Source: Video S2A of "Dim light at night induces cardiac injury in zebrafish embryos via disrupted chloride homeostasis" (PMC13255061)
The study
The authors expose zebrafish embryos to dim light at night (2.25 lux white light) from 6 hours post-fertilization for 72 h and examine the heart and circulation. They also test the role of zclca1, a calcium-activated chloride channel accessory gene, by microinjecting siRNA.

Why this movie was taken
It belongs to a pair comparing embryos injected with scramble (control) siRNA and with zclca1 siRNA; this one should be the scramble control. The line is most likely Tg(gata1:DsRed), in which red blood cells are red. According to the methods, live, unanaesthetised fish are held in 1% low-melting agarose and filmed by fluorescence microscopy for at least 5 s, over the cardiac region and the caudal vein. A single red-channel view is shown. Exact age, frame interval and scale are not given, and no clock or scale bar is visible in the frames supplied.

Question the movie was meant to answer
How do the heart region and the labelled blood cells move over time in this embryo?

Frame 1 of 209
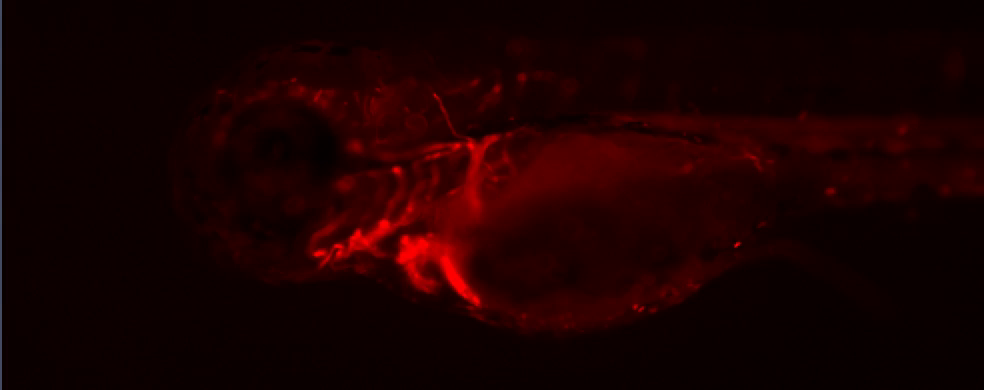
Here the gata1:DsRed-labelled red blood cells, if the line is as presumed, trace a closed single-loop circulation in a larva of probably about three days. The heart lies between the pharyngeal arches and the yolk. In zebrafish at this stage, venous blood enters the sinus venosus and atrium, passes through the atrioventricular valve into the ventricle, and leaves through the outflow tract to the ventral aorta and aortic arches. Pacemaker depolarisation and calcium-driven myocyte contraction power this cycle. Calcium-activated chloride currents could modify excitability or vessel tone, which is why zclca1 is of interest; this presumed scramble control should show the baseline.

The embryo already has a blood-filled circuit. Red cells fill the looping arch vessels beneath the head, and the trunk behind the ear where head and trunk veins appear to converge is probably the common cardinal vein. A dense band of cells along the front of the yolk is probably venous return approaching the heart. Just ahead of it, cells form a compact cluster and a fainter curved rim, probably blood inside the chambers, though the unlabelled myocardium leaves atrium and ventricle uncertain. No obvious pool of blood lies outside the vessels. One frame cannot show cardiac phase, beating or flow.

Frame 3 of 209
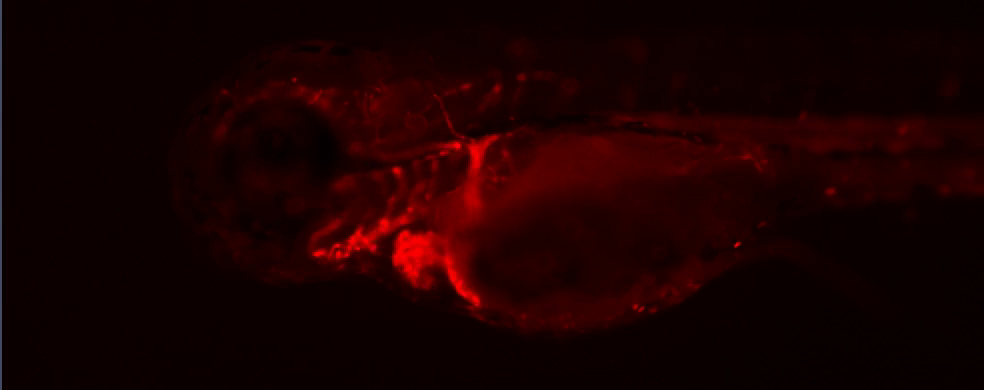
The heart is now moving blood: a chamber beside the arches has filled with red cells while the venous band along the front of the yolk has thinned. The compact cluster has become a broad, rounded mass next to the arches, but the ventral rim of the heart is still sparse. This is therefore probably the atrium at the end of its filling, with its walls relaxed and most of its blood not yet passed on. Filling of the ventricle by atrial contraction fits less well, because blood has not yet collected ventrally, though two chambers overlapping in this view could confuse the picture.

The arches support this phase. The faint strand of blood linking the heart to them has faded, and red cells that formed smooth streaks now look beaded. Since moving cells blur during an exposure, this suggests that forward flow has slowed between ejections. As calcium is cleared from cardiomyocytes they relax, and in zebrafish valves normally limit backflow, though neither is visible here. The change appeared within one frame step, but the unknown interval prevents a rate estimate.

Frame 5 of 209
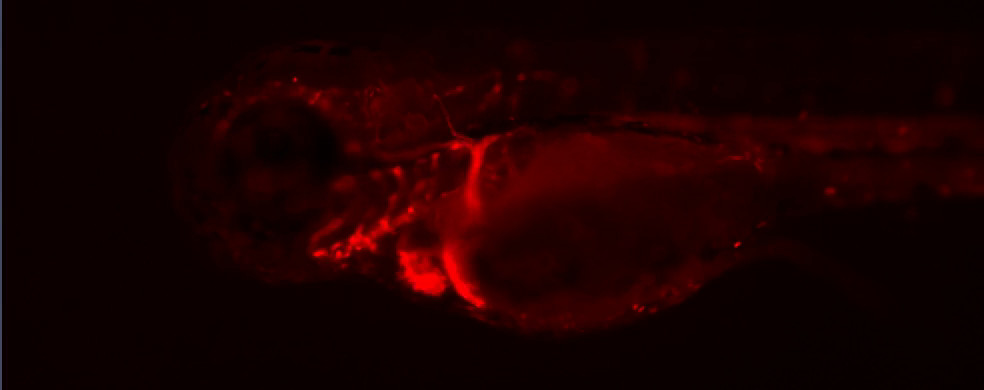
The heart has passed its blood from one chamber to the next. The dorsal part of the earlier blood mass, close to the arches, has emptied, and red cells are now packed ventrally. This is probably the result of atrial systole: depolarisation spreads through the atrium, calcium enters its myocytes, and contraction pushes blood through the atrioventricular canal into the relaxed ventricle. The handover from one mass to the other supports calling the dorsal chamber the atrium and the ventral one the ventricle.

The venous band along the yolk has become thicker and smoother just as the atrium stands empty, so returning blood is probably arriving to refill it; blood held back during the contraction, or some reflux, could also contribute. The arch cells remain beaded, so strong ejection has probably not begun, which fits atrial contraction preceding ventricular contraction. With unlabelled walls, the chamber identities remain inferred. The shift is abrupt, but an unchanged image before it is a repeated frame rather than a pause.

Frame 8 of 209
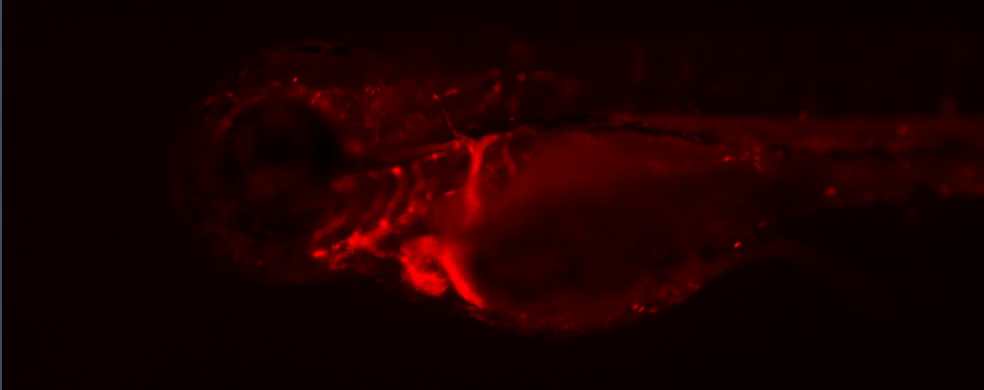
The ventricle has probably begun to eject while the atrium refills. A narrow strand of red cells again joins the front of the heart to the arches, as expected for the outflow tract and ventral aorta. Beaded cells in the arches have smeared into continuous streaks, so flow there has sped up. The ventral chamber still holds blood but is less densely packed, which fits early rather than completed ejection and supports calling it the ventricle.

The dorsal chamber, empty a moment ago, is full again where it meets the venous band along the yolk. This is best explained by the relaxing atrium drawing blood from the sinus venosus while a closed atrioventricular valve separates it from the contracting ventricle. Reflux from the ventricle could also fill it, but the simultaneous forward flow into the arches argues against this being the main source. Such alternation reflects the conduction delay at the atrioventricular canal, known from other zebrafish work.

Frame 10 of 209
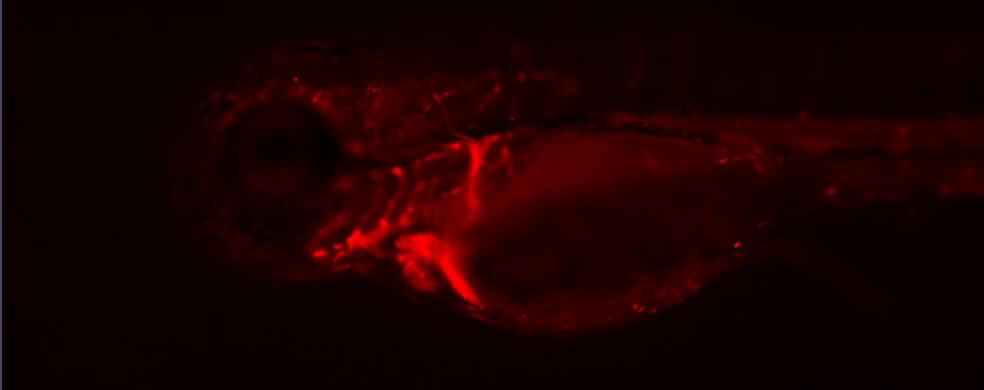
The ventricle has now delivered most of its stroke, and the atrium is loaded for the next beat. The ventral chamber has thinned to a speckled remnant, so some red cells stay behind as end-systolic volume. The strand joining it to the arches has faded, which suggests that ejection is ending and few cells are still passing through the outflow tract. This supports calling the ventral chamber the ventricle.

The dorsal chamber has become denser and runs straight into the venous band along the yolk, as expected for a relaxed atrium filling from the sinus venosus. Some reflux from the ventricle cannot be excluded, since the valve is unseen.

Far from the heart, the ejection leaves little trace. In a fine vessel at the rear of the yolk, possibly a subintestinal vein, red cells have moved a short way toward the head but look no more streaked than before. Small vessels beyond the heart have probably lost most of the pressure pulse to upstream resistance and vessel compliance.

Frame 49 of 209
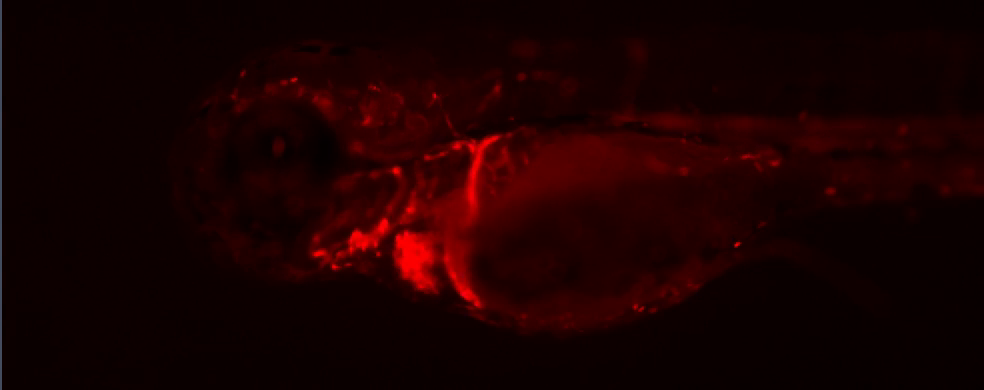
The heart is still beating with the same sequence, each atrial filling followed by one ventricular ejection, so conduction from atrium to ventricle appears intact over the beat seen here. Ventral packing of red cells, streaking through the outflow strand and arches, and dorsal refilling from the venous band recur in that order. The beat lasts roughly nine frames, but the unknown frame interval and repeated images prevent a heart rate or phase durations.

The current phase is probably early atrial emptying. The blood mass has separated from the yolk-side vein and now stretches toward the ventricle, as expected if contraction starts at the sinus venosus and sweeps toward the atrioventricular canal. More red cells already lie in the ventricle than at frame 3, when the atrium was full but had passed little on, so this view falls slightly later in the beat. Beaded arch cells fit the lull between ejections. No new pooling appears, so venous return seems to keep pace with output.

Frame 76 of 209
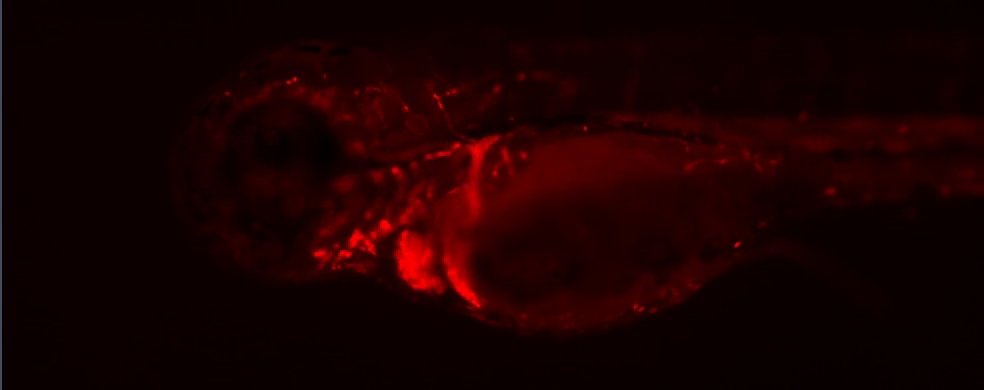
The heart has kept its rhythm: the atrium and ventricle still alternate one-to-one, and the atrium is again pushing red cells toward the ventricle. Successive returns to this phase are about nine frames apart, so pacing and atrioventricular conduction appear steady, with no visible dropped beat in the cycle just completed. In that beat, red cells packed into the ventricle, streamed through the outflow strand into the arches, then thinned there while the atrium refilled from the yolk-side vein. Repeated images leave only about four distinct views per beat, too few to detect small variations in interval.

The red-cell mass has separated from the venous band and its ventral end reaches slightly farther than before, probably a slightly later point in atrial emptying rather than a change in stroke. Arch cells are beaded again, so their flow remains pulsatile. The venous band is not progressively swelling, and the ventricle still clears most of its cells, which argues against developing congestion or failing contraction in this presumed control.

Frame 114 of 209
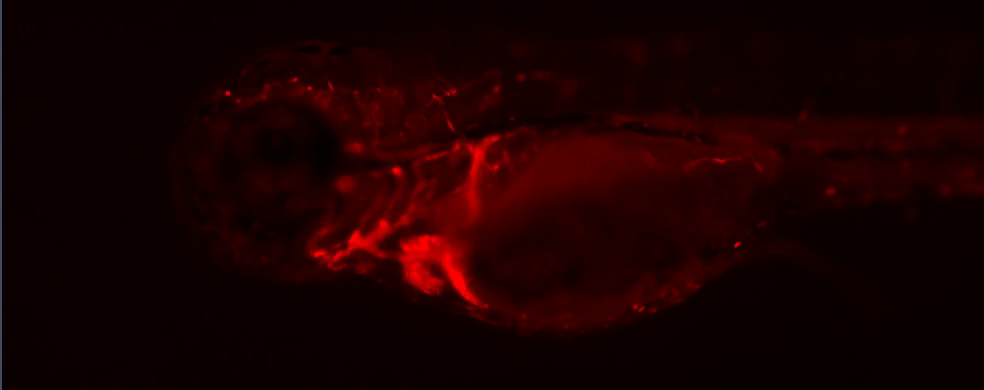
The heart is still running a steady one-to-one pump cycle and is now in ventricular ejection. Red cells stream through the outflow tract into smoothly streaked arches, the ventricle thins, and the atrium refills from the yolk-side vein. The beat still takes about nine frames, so pacing and atrioventricular conduction seem unchanged within this coarse sampling. One beat appears to linger in atrial emptying, around frames 83–86, but that is a single image shown four times rather than a slow transfer. Compared with frame 76, the difference is phase, not a decline in function.

The vein's behaviour refines the filling sequence. Its red cells stay fairly narrow and lumpy while the atrium is emptying, then become broad and smooth once it is empty and the ventricle is packed. The smearing and faint dorsal haze therefore more likely mark fast flow into a relaxing atrium than blood held back by the contraction, though reflux remains possible.

The presumed common cardinal vein stays smoothly filled throughout, whereas arch cells alternate between beads and streaks. Capillary resistance and vessel compliance probably damp the arterial pulse before blood returns. No progressive pooling is apparent in this presumed control.

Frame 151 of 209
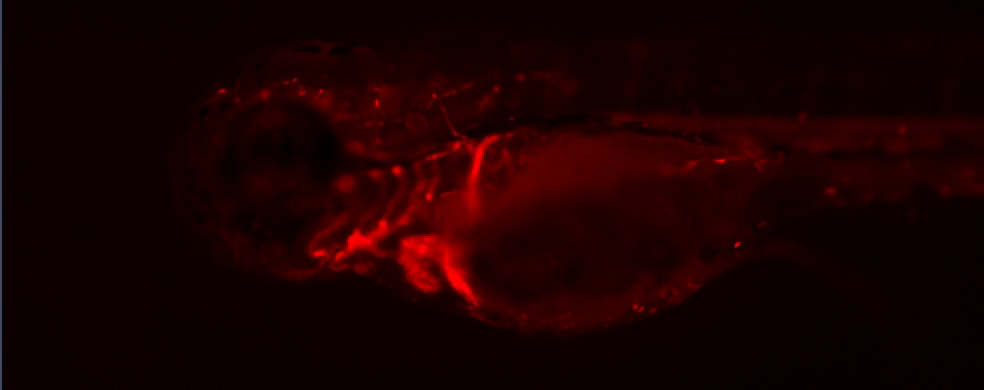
The heart holds a steady state: over about four more beats since frame 114, the atrium and ventricle keep alternating one-to-one at roughly nine frames per beat, with no visible dropped beat in the latest cycle. The embryo is again in ventricular ejection, so the near match with frame 114 shows repetition rather than a pause. The ventricle has thinned to a streaked remnant while the atrium has refilled from the yolk-side vein.

The arches stay streaked for about half of the cycle, from a still-packed ventricle until it has thinned, and return to beads as the atrium refills fully and begins to empty. In teleosts the outflow tract recoils elastically and smooths the ejected pulse (PMC4735684). That role is probably still small here, because in zebrafish its specialised elastin is first expressed at about three days and its smooth muscle appears at about four (PMC4735684). The ventricle's own contraction is the simpler source of this forward flow, although repeated images blur the timing.

The ventricle's residual blood, the venous band and the arch filling show no progressive change. Output and venous return therefore appear balanced in this presumed control, as expected if pacemaking and contraction are stable. Stroke volume cannot be measured from red-cell packing alone.

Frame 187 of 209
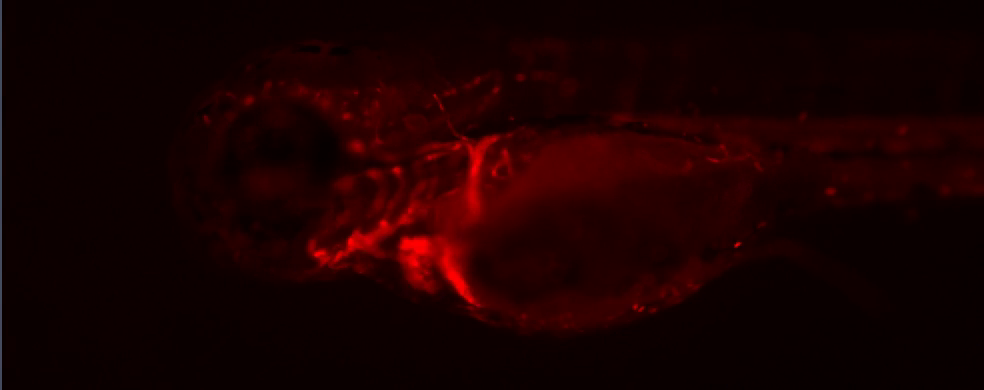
The heart keeps its steady one-to-one rhythm: after about four more beats at roughly nine frames each, it is back near the end of ventricular ejection. The latest cycle again runs from atrial emptying to a packed ventricle, then ejection with atrial refilling, with no visible dropped beat.

The ventricle's remnant is fainter than at frame 151 and the atrial red cells are more tightly clustered, which probably reflects a slightly later phase rather than a stronger stroke. The atrial cells look less blurred than the venous stream behind them, suggesting that they slow as the chamber nears full.

Behind the presumed common cardinal vein, red cells trace a small loop, perhaps a pectoral fin vessel. A bright cell or small cluster entered it a few images ago and has drawn out along it, and similar traces formed around frame 168 with dimmer spells between. Cells therefore probably pass through this narrow branch a few at a time rather than in a steady column. With no progressive pooling or chamber distension, stable pacing, conduction and venous return remain the best reading for this presumed control.

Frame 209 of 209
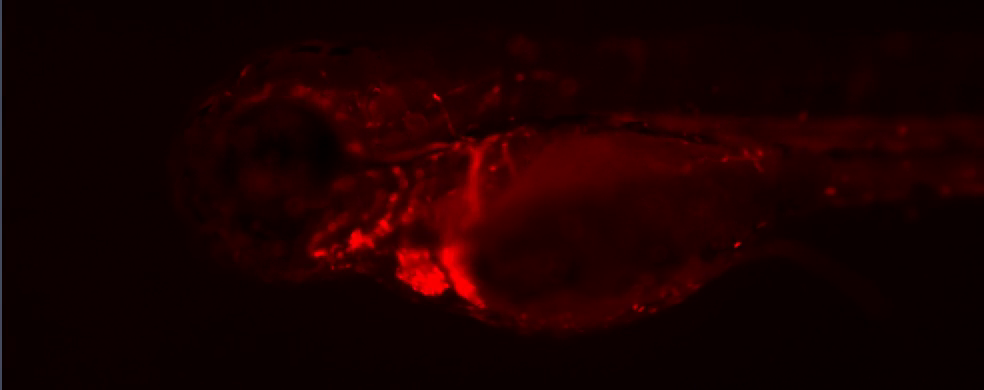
The ventricle is at or near the end of filling. The atrium has emptied across the atrioventricular canal, leaving red cells packed ventrally beside a dark dorsal space, while beaded arch cells show that ejection has barely begun. Individual cells stand out in the ventricle, so they have probably slowed briefly before depolarisation and calcium entry start its contraction. The yolk-side vein has broadened where it meets the empty atrium, which fits incoming blood poised to refill it, though reflux cannot be excluded.

The embryo ends the movie with the same one-to-one rhythm at roughly nine frames per beat, and the ventricle and vein look much as they did at this phase earlier. Behind the common cardinal vein, the small loop is no longer traced; a single bright spot sits at its start beside a streaked neighbouring vessel, which supports red cells passing through it intermittently. This presumed control therefore shows stable pacing, atrioventricular conduction and venous return. By itself it cannot reveal what zclca1 contributes.

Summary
The heart drives presumed gata1:DsRed-labelled red cells around a single loop. Blood returns along the front of the yolk, fills the dorsal chamber (probably the atrium), crosses into the ventral chamber (probably the ventricle), and leaves through the outflow tract to the arches. The two chambers fill alternately, and the ventricle refills 24 times in 209 frames, every 8–10 frames (mean about nine), so the one-to-one rhythm holds for the whole movie.

Within a beat, the atrium fills while the ventricle is nearly clear (frame 3), red cells stretch from atrium towards ventricle (frame 49), pack the ventricle (frames 5 and 209), then stream into the arches as the atrium refills (frames 8 and 151). Known pacemaker and conduction physiology, with delay at the atrioventricular canal from about 36–48 h (PMC2430899), would explain this order, although calcium and valves were not imaged. Flow at the base of the arches pulses. The presumed common cardinal vein stays filled without a detectable beat, and red cells in a fine vessel at the rear of the yolk move headward without one, so the pulse is lost in these vessels. No progressive pooling or chamber distension appears between frames 1 and 209.

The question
The movie answers it partly. The heart keeps a regular two-chamber alternation, with atrial emptying followed by ventricular packing and ejection; frames 5, 8, 49, 151 and 209 show the phases, and no beat is missing. Red cells move in pulses through the arches, beaded between ejections and streaked during them, while venous return refills the atrium.

The missing frame interval rules out heart rate and flow speed, repeated images leave about four views per beat, and unlabelled walls preclude chamber volumes. Caudal vein flow cannot be assessed here. The next movie in the same file series, probably the zclca1 siRNA partner, shows a narrow, elongated heart, dense red-cell accumulation in front of and over the yolk, and hardly any arch filling. That contrast supports this embryo being the scramble control. One embryo of each kind cannot establish what zclca1 does, and this one says nothing about dim light.

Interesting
1. The yolk-side vein is narrowest when the atrium is full, stays fairly narrow while the atrium empties, and broadens only once it is empty. This favours inflow drawn into a relaxing atrium over blood held back or pushed back by atrial contraction. Confidence is moderate, because four views per beat could miss brief reflux. High-speed imaging with tracked cells at the sinus venosus would test it.

2. Several bright spots along the rear underside of the yolk and in the trunk hold the same positions from frame 1 to 209 while nearby blood moves. They could be arrested red cells or autofluorescent pigment cells; another embryo of the study carries many similar fixed spots over the yolk and trunk, which makes arrested cells less likely. I am fairly sure they are stationary but unsure what they are. An endothelial reporter plus unlabelled siblings would separate these possibilities.

3. The small loop behind the presumed common cardinal vein, perhaps a pectoral fin vessel, is traced around frames 168 and 187 as bright cells pass, but holds only a bright spot at frame 209. Red cells may enter a few at a time because of plasma skimming or changing resistance. Confidence is moderate for intermittent passage and low for its cause. Fast tracking with a plasma dye would distinguish cell entry from plasma flow.

